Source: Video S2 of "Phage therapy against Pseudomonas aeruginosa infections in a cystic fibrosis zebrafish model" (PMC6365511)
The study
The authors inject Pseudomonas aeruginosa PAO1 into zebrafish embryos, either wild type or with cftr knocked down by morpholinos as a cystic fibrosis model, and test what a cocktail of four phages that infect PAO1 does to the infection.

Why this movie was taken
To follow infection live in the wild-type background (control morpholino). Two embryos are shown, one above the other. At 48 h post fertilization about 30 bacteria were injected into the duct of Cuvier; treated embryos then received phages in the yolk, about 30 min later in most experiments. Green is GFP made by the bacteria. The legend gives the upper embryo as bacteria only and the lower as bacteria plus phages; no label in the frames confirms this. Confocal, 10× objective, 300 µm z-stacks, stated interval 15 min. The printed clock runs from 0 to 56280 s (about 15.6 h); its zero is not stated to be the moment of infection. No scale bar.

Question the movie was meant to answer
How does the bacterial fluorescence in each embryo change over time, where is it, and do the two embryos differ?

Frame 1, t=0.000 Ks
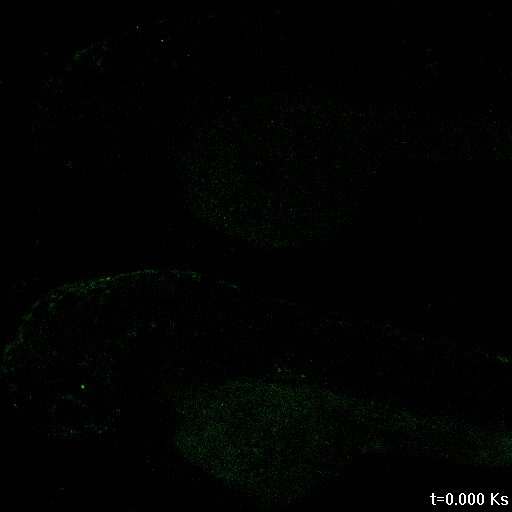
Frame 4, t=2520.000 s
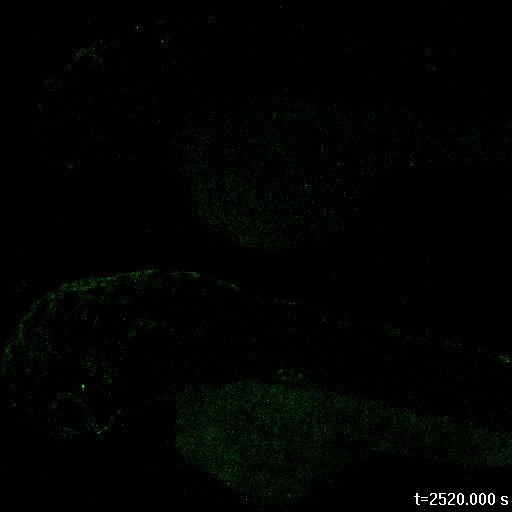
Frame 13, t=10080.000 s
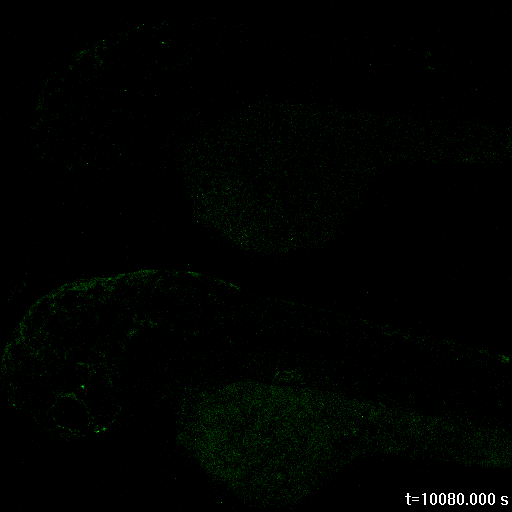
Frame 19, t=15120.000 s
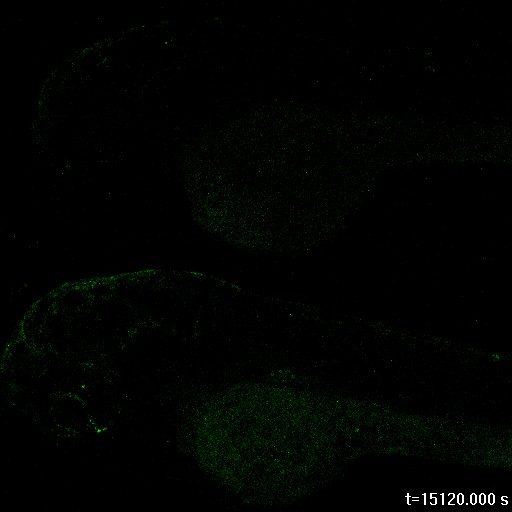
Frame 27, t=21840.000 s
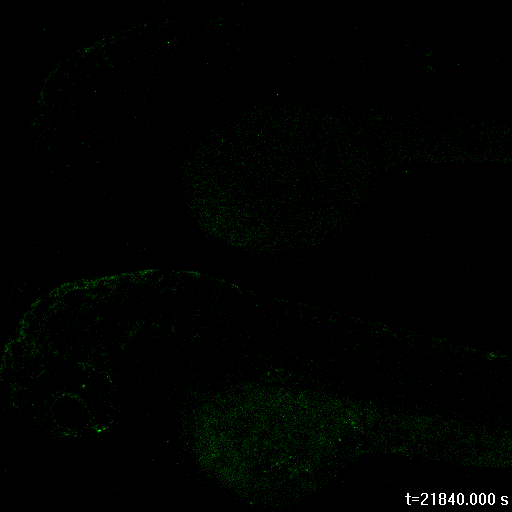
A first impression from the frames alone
The first yolk foci form beside a local dark gap in the yolk signal, possibly a yolk-injection wound. Seen: from about frames 6 to 20 the rear yolk has a small patch where the diffuse yolk signal is weak. The first persistent spot (frames 18 to 20) sits at its edge, and the later pair (frame 23) and grains (frames 25 to 27) collect around the same place. The upper embryo has no obvious matching gap. Background: treated embryos received phages by needle into the yolk, and wounds attract neutrophils and macrophages. Inference: the gap could be the puncture site and the foci recruited phagocytes, carrying bacteria or autofluorescent. The injection itself would then explain why foci appear in only one embryo, and would support the lower one being phage-treated. A melanophore shading the yolk, or normal yolk shape, could also make the gap.

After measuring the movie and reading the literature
Yolk bacteria near dim patch, not needle wound
The first lasting bright spot in one fish embryo's yolk does appear at the edge of a dim patch, but only some spots start there and the paper's own figure labels that embryo as not given phages, so a phage-injection wound is an unlikely cause.

The first reader saw spots appear beside a dim patch in the rear yolk of the lower embryo, and proposed that the patch is the phage-needle wound and the spots are recruited phagocytes. The patch and the first spot are there. The clustering is weaker than described, and the wound is not supported.

First, what cannot be tested: there is no brightfield, injection record, phagocyte reporter or buffer-injected control. Nothing here can show a puncture, pigment cell or phagocyte directly.

Seen: in frames 6-20 the deepest dip in the lower yolk lies where the yolk ball meets the extension, at 0.42 of its surroundings against a 1st percentile of 0.61. It exists from frame 1 and its raw signal hardly changes while the rest brightens. The first lasting focus appears at frame 17, 16 px from its centre. But counted as separate tracks, only 2 of 5 foci born by frame 27 lie within 25 px (p = 0.083), and a long-lived one starts at frame 20, 113 px away. By frame 40 it is 5 of 13 (p = 0.007), with tracks not fully independent. Some local preference may be real; it does not include most foci. The upper yolk has a shallower dip without a focus population.

The wound idea needs the lower embryo to be the phage-treated one. Fig. 3c shows the same pair stacked the other way: the spotted embryo, matched by eye by its lens-edge spot, rear-yolk arch and ventral grains, is labelled WT+PAO1. The text agrees that the untreated embryo brightens. The Video S2 legend says the opposite, and its claimed rise in the upper embryo is absent. One label is wrong. That it is the movie legend is my inference, and partly assumes that phages work.

Video S3 helps on one point and not on another. Its '+ Bacteria' embryo, 1 of 1, gains many yolk foci without phage injection, so yolk foci need no phage needle. It does not repeat 'gap first, foci at its edge': 0 of 27 early detections lie within 40 px of the dim zone.

Best reading: PAO1-GFP grows in or on the yolk, perhaps partly in phagocytes, as Fig. 1a and PMC4585009 make ordinary. The early gap is probably the normal junction, and its nearness to the first foci partly chance. A bacterial needle track remains possible, because one supplement legend places the bacteria 'in the yolk sac'. Cause is untested throughout, and the claim covers this one embryo. The useful by-product is the label conflict between Video S2 and Fig. 3c.

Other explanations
1. Phage-needle wound with recruited phagocytes (first reader): about 6%. For: first focus 16 px from the gap; 5 of 13 births within 25 px by frame 40; treated embryos were injected in the yolk; the movie legend. Against: Fig. 3c label; only 2 of 5 early births near the gap; a lasting focus 113 px away from frame 20; the gap shows no healing trend. Direct test impossible here.
2. Bacteria placed in the rear yolk by the needle, gap as its track: about 12%. For: Fig. S3 legend says PAO1 went 'in the yolk sac'. Against: the duct of Cuvier is the stated route (task background) and lies anteriorly.
3. Bacteria inside phagocytes over the yolk: about 35%, compatible with the best explanation and needing no puncture. For: foci move and break up; macrophages engulf PAO1 in Fig. 1b; Staphylococcus given into the circulation reaches granulocyte-like yolk-sac cells. Against: no reporter.
4. Melanophore shading: about 15% for the gap. PTU, which suppresses pigment, was in the mounting medium. Untestable without brightfield.
5. Chance nearness of foci to a normal dim notch: about 40% for frames 6-27 (p = 0.083), less for later frames.
6. Bacteria clearing yolk: see novel case.

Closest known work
PMC6365511 (source, opened): same embryos; plots yolk foci in the bacteria-only embryo; gap not discussed. PMC4585009 (opened, passages): nearest other result. GFP Staphylococcus aureus given into the zebrafish circulation is found in large numbers in granulocyte-like yolk-sac cells at 26 hpi; same arrival at the yolk without yolk injection; differs in bacterium and has no dim patch in the passages read. PMC10740789 (opened, passages): P. aeruginosa injected into early yolk raises mortality; no such imaging in the passages read. PMC9520727 (opened, passages): PAO1, phages and zebrafish; excludes yolk autofluorescence from GFP measurement, relevant to the diffuse signal. Left as new: only the nearness of some foci to a dim notch, in one embryo.

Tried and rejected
Repeated or spliced frames: none; frame 69 has no image signal. Gap as noise: rejected. Gap unique to the lower embryo: not upheld. Counting repeated detections (4/5, 7/12, 22/44 near the gap) overstated the clustering and is replaced by track births. Fixed-disc ratios with a mean ring were contaminated by bright foci. Early growth of the gap: rejected, dim area flat or falling to about frame 45. My first reading that S3 repeats 'foci beside a dim zone' failed when measured for early frames and is withdrawn. A search for injection-site phagocyte recruitment with phage therapy found nothing close.

